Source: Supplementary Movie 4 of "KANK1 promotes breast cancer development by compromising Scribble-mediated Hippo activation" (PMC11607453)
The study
The authors ask what KANK1 does in breast tumour cells, using knockout mice with PyMT-induced mammary tumours, tumoroids grown in matrix gel, and the human breast cancer cell line MCF7 with KANK1 deleted by CRISPR/Cas9.

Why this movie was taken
It belongs to a set of three MCF7 movies: KANK1 wild type, KANK1 knockout (this one), and knockout expressing a non-phosphorylatable form of the transcriptional co-activator TAZ. Small cell clusters were embedded in basement membrane matrix (BME/Matrigel) and filmed for 5 days on an inverted microscope in an incubator. Single panel, greyscale, apparently transmitted light, with no fluorescent marker. The frames are labelled KANK1-KO and carry a clock from 0 to 120 hr; the file has 61 frames, so about 2 h apart if evenly spaced (the methods say images were taken every hour). No scale bar is visible; scale not stated.

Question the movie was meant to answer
How do the size and shape of an MCF7 tumoroid lacking KANK1 change over 5 days in matrix?

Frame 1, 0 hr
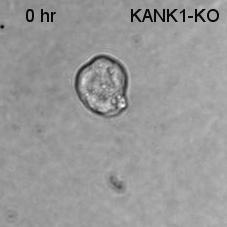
MCF7 cells are luminal, oestrogen receptor-positive breast cancer cells that keep E-cadherin junctions, so in basement membrane matrix they normally grow as cohesive clusters. They grip laminin and collagen IV through integrins, and a cluster enlarges mainly by division, offset by cell death. In other cells, KANK1 binds talin at the rim of focal adhesions and helps anchor cortical microtubules there, so it can tune adhesion and contractility. Growth is also governed by the Hippo pathway, whose kinases phosphorylate TAZ and keep it out of the nucleus. The companion movie with non-phosphorylatable TAZ shows that the authors are testing whether KANK1 acts through this route. Here the cells lack KANK1, and the test is how far they can expand and what shape they build.

At the start the cells form one small, compact, slightly lobed cluster. Its smooth, continuous edge suggests that junctions and cortical tension hold the cells together, and none extends a protrusion into the matrix. Cell borders are too indistinct in transmitted light to count cells, and no clear lumen is visible. At one edge, a small knob holds refractile, vesicle-like bodies, probably a dying or vacuolated cell, though this frame alone cannot tell. Growth and any knockout effect remain to be seen.

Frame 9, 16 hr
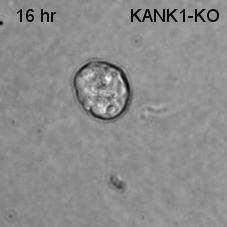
The KANK1-null cells spend these hours rounding up and rearranging rather than expanding. The cluster's projected area hardly changes over 16 h, so any division is either slow or balanced by cell loss and tighter packing. By 2 h the edge knob has been drawn into a smoother outline, as expected if E-cadherin junctions and cortical actomyosin minimise the cluster's free surface. Losing KANK1 has therefore not abolished cohesion.

The vesicle-like bodies from the knob lie along the margin at 2 h. By 4 h faint refractile material already touches the outside of that flank beside a bright vesicle within it, and by 6 h the group is no longer distinct. The outside material lies farther away from 10 h and looks elongated, after sitting close again at 8 h. This fits the cluster shedding a dying cell or its fragments, though unrelated debris drifting into focus could look the same.

Inside, the texture changes from frame to frame, so the cells are probably shifting neighbours or turning together, but the sampling is too coarse to tell these apart. No cell invades the matrix.

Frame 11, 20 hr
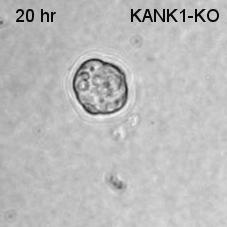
The KANK1-null cluster is still remodelling rather than growing: its projected area at 20 h is about what it was at 16 h. At 18 h a cell, or part of one, bulges from the margin next to a sharp notch, and by 20 h the bulge has gone, leaving only shallow lobes. The contacts therefore loosen and tighten within about 2 h without a cell leaving. The bulge could be a surface cell being squeezed outward by its neighbours or rounding for mitosis, but no daughter pair is resolved.

A round vesicle or vacuole sits near one edge at 16 h, one appears near the opposite side at 18 h, and two lie on another flank at 20 h. If any are the same, the cells are turning together, but shuffling or the focus shift at 20 h could also explain this.

The loose material outside now lies closer to the cluster in separate pieces, while debris farther off stays put. This weakens the idea of a fragment simply shed and left in the gel.

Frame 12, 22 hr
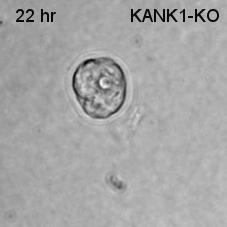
The KANK1-null cells keep repacking within an intact boundary: over 2 h the cluster changes from a slightly elongated, shallowly lobed form to a smoother oval. It lengthens by only about a twentieth while its width barely changes, so projected area rises only slightly. That is too little to call growth, since the cells could simply be shifting out of depth into the imaging plane. The shallow notches have mostly smoothed out, which fits junctions and cortical tension drawing the surface cells together again.

Inside, the paired vesicles on one flank are no longer visible, and a single refractile round body lies nearer the centre. It could be a vacuole, a dying cell's remnant or a tiny lumen. A change of focal plane could also reveal it, so it does not establish rotation.

The loose pieces beside the cluster now appear as a faint streak, while the farther debris stays put. Local pulling on the matrix might do this, but so might drifting or defocused debris. No cell protrudes into the gel.

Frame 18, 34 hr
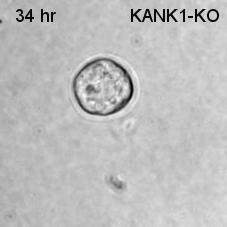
The KANK1-null cells keep remodelling without clear net growth: the cluster goes from oval back to nearly round, and its projected area at 34 h is only a few per cent larger, no more than it varies between frames. MCF7 cells commonly double in one to two days in culture, so either few have divided or new cells are offset by loss or tighter packing.

The surface cells repeatedly loosen and re-seal. Notches open at 26 h, a small refractile knob projects at 30 h, only a slight point remains at 32 h, and the rim is smooth by 34 h. The knob may be a bleb or a cell being squeezed out and then drawn back, but no extrusion is visible. From 28 to 32 h the margin's irregularity sits progressively farther round the rim, which hints at collective turning, though separate bulges could mimic it. Vesicles inside come and go too quickly to track.

The loose material beside the cluster changes shape but stays nearby, and no cell invades the matrix.

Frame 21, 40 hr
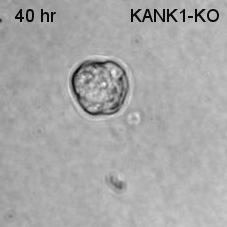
The KANK1-null cells are still reshaping their surface without building a larger cluster. Projected area is slightly smaller at 40 h than at 34 h, within the range of earlier fluctuations, so net expansion remains undetectable.

The clearest event is at 38 h, when a pale, thin-walled bulge stands out from one flank beside a sharp notch. It is gone by 40 h, and a thin, layered rim lies along the opposite flank. The bulge may be a large bleb, where cortex detaches and pressure pushes the membrane out, or a surface cell briefly loosened from its neighbours. The rim may be a cell flattened over the surface. If it is the same cell, the cluster has turned, but 2 h sampling cannot show that.

Dark bodies appear inside a rounded area at 36 h and are not recognisable at 38 h. They could be nucleoli or condensed chromosomes, but no division is resolved.

The loose material beside the cluster now looks like one round, refractile body, possibly a cell remnant coming into focus.

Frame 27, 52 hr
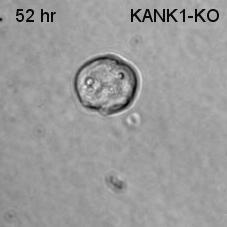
The KANK1-null cells are still reorganising, and the cluster now shows the first sign of enlarging. From 44 h its projected area stays at or above the upper end of its first 40 h; it peaks at 48 h, about a fifth above that at 40 h, and even the dip at 50 h is about a tenth above. Slow growth is therefore likely, though flattening or turning of a non-spherical cluster could supply part of it, and no division is resolved.

The surface cells still loosen and re-seal within about 2 h: notches and a pale bulge at 44 h are largely smoothed by 46 h. A small marginal point then appears farther round the rim at 48, 50 and 52 h. Refractile vesicles on another flank seem to shift in the same direction between 46 and 48 h, which suits collective turning, as reported for spherical mammary acini (PMC4686989). It remains unproven, because the interior is too rearranged between frames for any vesicle to be followed.

Two distinct vesicles at 52 h are probably vacuoles or apoptotic remnants rather than a shared lumen. No cell invades the matrix.

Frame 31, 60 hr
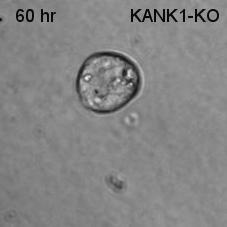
The KANK1-null cells briefly open a deep gap in their surface and then reseal it, while the cluster goes on enlarging slightly. Projected area dips at 54 h, when it becomes a narrower oval, then rises to 60 h, when it is nearly a tenth above 52 h and about a fifth above the start, its largest so far. Every frame stays above the range of the first 40 h, so slow growth is the simplest reading, although a flattened or turning cluster could still contribute.

At 56 h a cleft cuts into one flank and a pale, vesicle-filled knob protrudes beside it. By 58 h the rim is continuous and two refractile vesicles lie just inside that flank. The knob may be a blebbing or dying cell that its neighbours enclosed rather than expelled, since no new fragment appears outside. Rotation out of view is also possible.

By 60 h the surface is smooth, with vesicles and dark bodies gathered on the opposite flank. These could be vacuoles or apoptotic remnants; they do not form a lumen, and their rapid rearrangement prevents tracking. The cells remain cohesive and none invades.

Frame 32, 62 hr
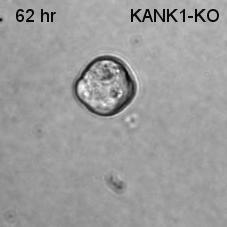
The KANK1-null cells pull back into a more angular cluster, so part of the recent enlargement is reversible. Projected area falls by about a seventh in 2 h, too fast to need cell loss, and no new fragment appears outside; it is left only slightly above its starting value. Contraction, tighter packing or a non-spherical cluster turning its narrower face to the lens could each explain it.

The smooth rim of 60 h now has blunt corners, and a pale lobe meets its neighbour at a shallow notch on one flank, probably a single surface cell bulging as its contacts loosen. On the opposite flank the margin is thick and layered, as at 40 h, which fits a cell flattened over the surface, though a tilted edge or slight focus change could look similar.

The vesicles and dark bodies of 60 h are no longer recognisable, and different dark patches have appeared, so the interior has been reshuffled or turned. The cluster also shifts slightly while the farther debris stays put. No cell invades the matrix.

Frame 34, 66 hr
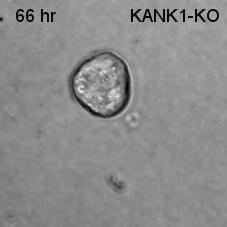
The KANK1-null cells keep changing the cluster's shape and regain the size lost at 62 hr. The notch beside the pale lobe at 62 hr has closed by 64 hr, when the cluster is a smooth, broad oval, and by 66 hr it has straighter flanks meeting at blunt corners. Its projected area rises by more than a tenth, back to about its 60 hr value and nearly a fifth above the start. The 62 hr dip was therefore a passing contraction or reorientation, laid over a slow enlargement. Uneven cortical tension among the surface cells probably flattens some flanks while their junctions hold.

The whole cluster also shifts by less than a tenth of its diameter, while the nearby refractile body and the farther debris stay put. The cells are therefore probably moving against the gel, and that body is not simply attached to them.

Two round vesicles, one larger and ringed, lie side by side at 64 hr; by 66 hr only a small ring-like one is clear, at the nearest margin. Turning could carry it there, but a focal change or a different vacuole fits too. No lumen persists, and no cell invades.

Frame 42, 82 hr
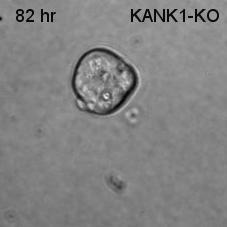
The KANK1-null cells keep loosening and re-sealing one stretch of surface while the cluster slowly grows. At 72 hr a pale lobe and a small refractile knob project from the same flank. By 74 hr a sharp cleft cuts in there, by 76 hr it has closed around a small vesicle-bearing knob, and at 82 hr two small knobs bulge from nearby. These are probably blebs or dying cells that stay attached, since no new fragment appears outside. Weak adhesion at this spot is a guess.

From 74 to 82 hr a bright vesicle recurs in much the same place inside that side. If it is one vacuole or apoptotic remnant, this weakens the case for steady turning in the imaging plane, although a full turn between frames could escape notice.

Projected area has averaged roughly a tenth above its 66 hr value since 74 hr, and nearly 30 per cent above the mean of the first 40 hr. Growth that persists this long through repeated reshaping probably includes new cell mass, though flattening may add to it; no division is resolved and no cell invades.

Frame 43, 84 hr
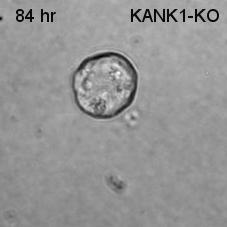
The KANK1-null cells reseal the weak flank and round up, without measurable growth. Both small knobs present at 82 hr are gone, and a continuous rim with only shallow corners replaces the angular outline, while projected area stays about the same. No new fragment appears outside, so the knobs were probably retracted blebs or surface cells drawn back in by junctions and cortical tension, although turning out of view could also hide them.

The vesicle that recurred from 74 to 82 hr is no longer recognisable at its old site. A bright granule now lies toward the opposite side, and a coarse, dark granular patch sits near another margin, probably a vacuolated or dying cell. This fits reshuffling or turning, but identity cannot be followed across 2 h.

The cluster shifts slightly toward the loose refractile body, which moves less but in the same direction, while farther debris stays put. Local pushing through the gel or a weak attachment could explain this, so the earlier case against attachment is weaker. No cell invades.

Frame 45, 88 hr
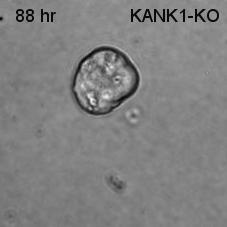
The KANK1-null cells again loosen and reshape their surface without measurable growth: projected area stays within a few per cent of its 84 hr value. At 86 hr the cluster is a narrower oval, with a small pale bulge beside a notch on one flank. By 88 hr only a slight point remains there, while the flank facing the loose refractile body has flattened and slightly indented between two broad lobes, with a layered edge. One surface cell probably overlaps its neighbour there, although a tilted edge could look similar.

The coarse granular patch is gone by 86 hr, when two ringed vesicles lie along one side. Refractile vesicles at 88 hr lie nearer one end; if they are the same, they have been carried round, but identity is uncertain.

The cluster drifts away from the loose body, which follows by a smaller distance while farther debris stays put. Because it now follows rather than being approached, simple pushing explains less; pulling through the gel or a weak tether fits better. No cell invades.

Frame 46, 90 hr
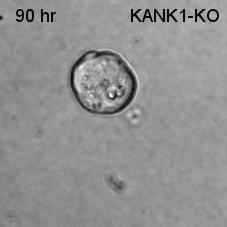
The KANK1-null cells smooth one flank and loosen another, again without growing: the cluster is nearly round at 90 hr and its projected area is the same or a few per cent smaller. The flank facing the loose refractile body has lost its indentation and layered edge and now bulges evenly. On the far side, a pale, thin-walled blister has lifted beside a small notch, probably a bleb or a surface cell overlapping its neighbour. Either the first fold resealed while a new one opened, or the cluster turned and carried it round; 2 h sampling cannot separate these.

Two refractile round bodies now sit side by side inside the smoothed flank, probably vacuoles or apoptotic remnants rather than a lumen. The group near one end at 88 hr is no longer recognisable.

As this flank fills out, the loose body moves very slightly away while farther debris stays put. That fits pushing through the gel, so my preference for pulling or a tether at 88 hr is weakened. No cell invades.

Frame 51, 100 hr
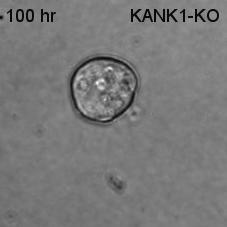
The KANK1-null cells open the deepest cleft of this interval and reseal it within about 2 h, so surface contacts remain weak in places yet quickly recoverable. The cluster narrows and notches on one flank at 92 hr, smooths by 94 hr and becomes angular at 96 hr. At 98 hr the flank facing the loose refractile body folds in between two broad lobes. By 100 hr only a flattened stretch remains and the outline is nearly round. Probably neighbouring cells pulled apart locally, then junctions and cortical tension closed the gap; a groove turning into view could look similar.

Between 92 and 94 hr the whole cluster also moves by about a tenth of its diameter toward the loose body, which barely shifts while farther debris holds still. The body edges slightly toward the cluster as the cleft opens, but it did not follow the larger movement, so neither steady pushing nor a tether is established.

Several ringed vesicles gather near the cleft at 98 hr and are scattered by 100 hr, probably vacuoles or apoptotic remnants. Projected area dips at 92 hr and ends 4 to 10 per cent above 90 hr, depending on where the edge is drawn, and no cell invades.

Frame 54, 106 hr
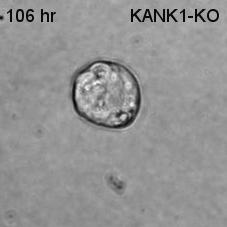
The KANK1-null cells carry the cluster over the spot where the loose refractile body lay, while their surface opens and reseals. At 102 hr the margin facing that body is indented beneath a blunt, thick-edged lobe, probably a surface cell overlapping its neighbours. By 104 hr the outline is round, and the cluster's edge has reached the body, which has barely moved. By 106 hr the cluster has shifted farther that way and the body can no longer be seen. It may lie above or below the cells, or they may have taken it in; a ringed vesicle beside dark material just inside that margin could be it, but a similar granular patch was already inside at 104 hr. The body stayed put as the cells advanced, so they neither pushed it ahead of them nor drew it along.

At 106 hr a rounded, granular cell-like outline stands out near the opposite margin, possibly a cell rounding up or loosening from its neighbours; no division is resolved. Projected area dips at 102 hr, when the cluster is indented, and by 106 hr is 6 to 8 per cent above its 100 hr value and larger than in any earlier frame. No cell invades the matrix.

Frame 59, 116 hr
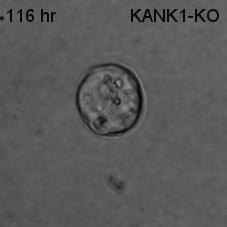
The KANK1-null cells stretch the cluster into an oval and round it up again, now at a size it never reached before 106 hr. Projected area peaks at 112 hr, about 8 per cent above its 106 hr value, then partly falls back by 116 hr, yet every frame exceeds all those up to 104 hr. Continued slow growth is likely, although flattening could add to it. The cluster also moves on by about an eighth of its diameter by 114 hr, toward the farther debris, and then partly back.

One flank loosens first. A pointed bulge stands out at 110 hr, a notch lies beside a vesicle-bearing lobe at 112 hr, and edges look layered at 114 hr. By 116 hr the rim is smooth and round, so junctions and cortical tension have probably drawn these surface cells back in. Where the rim draws back at 110 and 114 hr, refractile spots reappear just outside it, where the loose body lay at 102 and 104 hr. The body therefore probably stayed in the gel under or over the cells and was not engulfed.

At 108 hr a pale rounded area surrounds a dark centre, possibly a mitotic or dying cell, but no daughters follow recognisably. Scattered ringed vesicles from 112 hr onward probably mark vacuoles or apoptotic remnants, not a shared lumen. No cell invades the matrix.

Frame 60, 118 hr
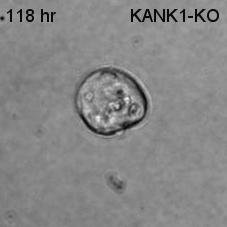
The KANK1-null cells loosen one flank again within 2 h of rounding up, without growth. The flank facing the farther debris flattens and indents slightly, leaving a blunt lobe to one side, while projected area stays within a few per cent of its 116 hr value. A small pale knob sits just outside the indentation, probably a bleb or the edge of a loosened surface cell, although a fragment outside the cluster could look the same. Uneven cortical tension where two surface cells meet is a likely cause, with junctions still holding the rest of the rim smooth.

Inside, a faint ringed vesicle keeps nearly the same place on one side, whereas the dark granular body near the margin and the paired vesicles at the opposite end are no longer recognisable. If that vesicle is the same one, local reshuffling fits this interval better than the whole cluster turning in the imaging plane. A large ringed body now lies in the blunt lobe, probably a vacuole or apoptotic remnant. No cell invades the matrix.

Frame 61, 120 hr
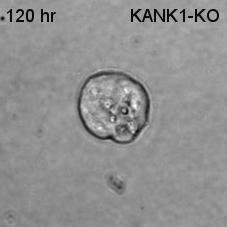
The KANK1-null cells push one surface cell outward on the flank that had flattened at 118 hr. A rounded lobe with a dark granular centre now stands there beside a sharp notch, where the small pale knob lay. That knob was therefore more likely the edge of this loosened cell than a separate fragment. The dark centre could be a nucleus, vacuoles or early death, and neither extrusion nor division is seen. A thin layered edge beside the lobe suggests overlap with a neighbour, while the rest of the rim is smooth.

The cluster shifts by nearly a tenth of its diameter toward the farther debris, which stays put. Its projected area rises by about a tenth to the largest of the movie, part of which is the new lobe. The ringed vesicles are rearranged and form no shared lumen.

Over five days these cells stay cohesive, mobile and non-invasive, and projected area rises about 1.6-fold, almost all of it after the first 40 hr. If the cluster is roughly spherical, that is about one doubling of volume, so division was probably slow or offset by loss. This movie alone cannot attribute that to losing KANK1.

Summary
MCF7 cells probably stay together through E-cadherin junctions, while cortical tension rounds the cluster and integrins grip the matrix. Division enlarges it, offset by cell death or loss. Without KANK1, the cluster stays compact and non-invasive for 120 hr. It first rounds up, with an edge knob absorbed by 2 hr, and projected area at 40 hr is no larger than at 0 hr. Surface cells repeatedly bulge, open notches and reseal within about 2 hr (38–40, 56–58, 98–100 hr), so contacts loosen without lasting cell separation.

After a lag of about 40 hr the cluster grows slowly: projected area is about a fifth above its starting value at 60–66 hr, a third at 100 hr and 60 per cent at 120 hr. Rises and falls of about a tenth between frames lie on top of this trend. From about 92 hr the cluster moves about a third of its diameter through the gel while farther debris stays put. At 120 hr a surface cell bulges beside a notch. No division is resolved and no shared lumen persists.

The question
A KANK1-null tumoroid enlarges about 1.6-fold in projected area over five days, nearly all of it after 40 hr. If it were spherical, its volume would about double once, slow against the roughly 42 hr doubling reported for MCF7 cells in culture (PMC1972545), though flattening, death and packing also affect volume. Shape goes from a slightly elongated, knobbed cluster to a rounded one with transient lobes and clefts, never sending invasive strands.

In the companion movies, the wild-type cluster starts about a quarter larger and enlarges without such a lag, to nearly 1.5 times its early area by 60 hr and about 1.75 by the end, with a smoother rim. The knockout with non-phosphorylatable TAZ more than doubles its area and becomes coarsely lobed. This pair fits KANK1 loss delaying growth, and TAZ activity overcoming that, but there is one cluster per condition, starting sizes differ, no scale bar is shown, and nothing here reports TAZ or division.

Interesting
1. The cluster moves through the matrix without visible protrusions, mostly after 92 hr. The wild-type cluster also takes steps as large, but ends nearer its start, so mobility itself is not peculiar to the knockout. Cells may crawl collectively or push through softened gel. I am confident of the displacement, not the mechanism. Embedded beads, integrin blockade and protease inhibition would test it.

2. Surface cells bulge and reseal repeatedly, and the rim is more irregular than in the wild-type cluster, which bulges more rarely (for example at 44 hr). Uneven cortical tension or weak contacts could cause this, but a smaller cluster with fewer cells would also look more lobed, and turning may mimic some events. Labelled E-cadherin and myosin imaged every few minutes, with ROCK inhibition and size-matched wild-type clusters, would separate these.

3. The loose refractile body is lost from view at 106 hr as the cluster covers its position, but refractile spots return at that site when the rim draws back at 110 and 114 hr. It probably stayed in the gel, passed over rather than engulfed. The ringed vesicles inside are therefore more likely the cells' own vacuoles or apoptotic remnants. A lysosome dye, a caspase-3 reporter and three-dimensional imaging would distinguish these.

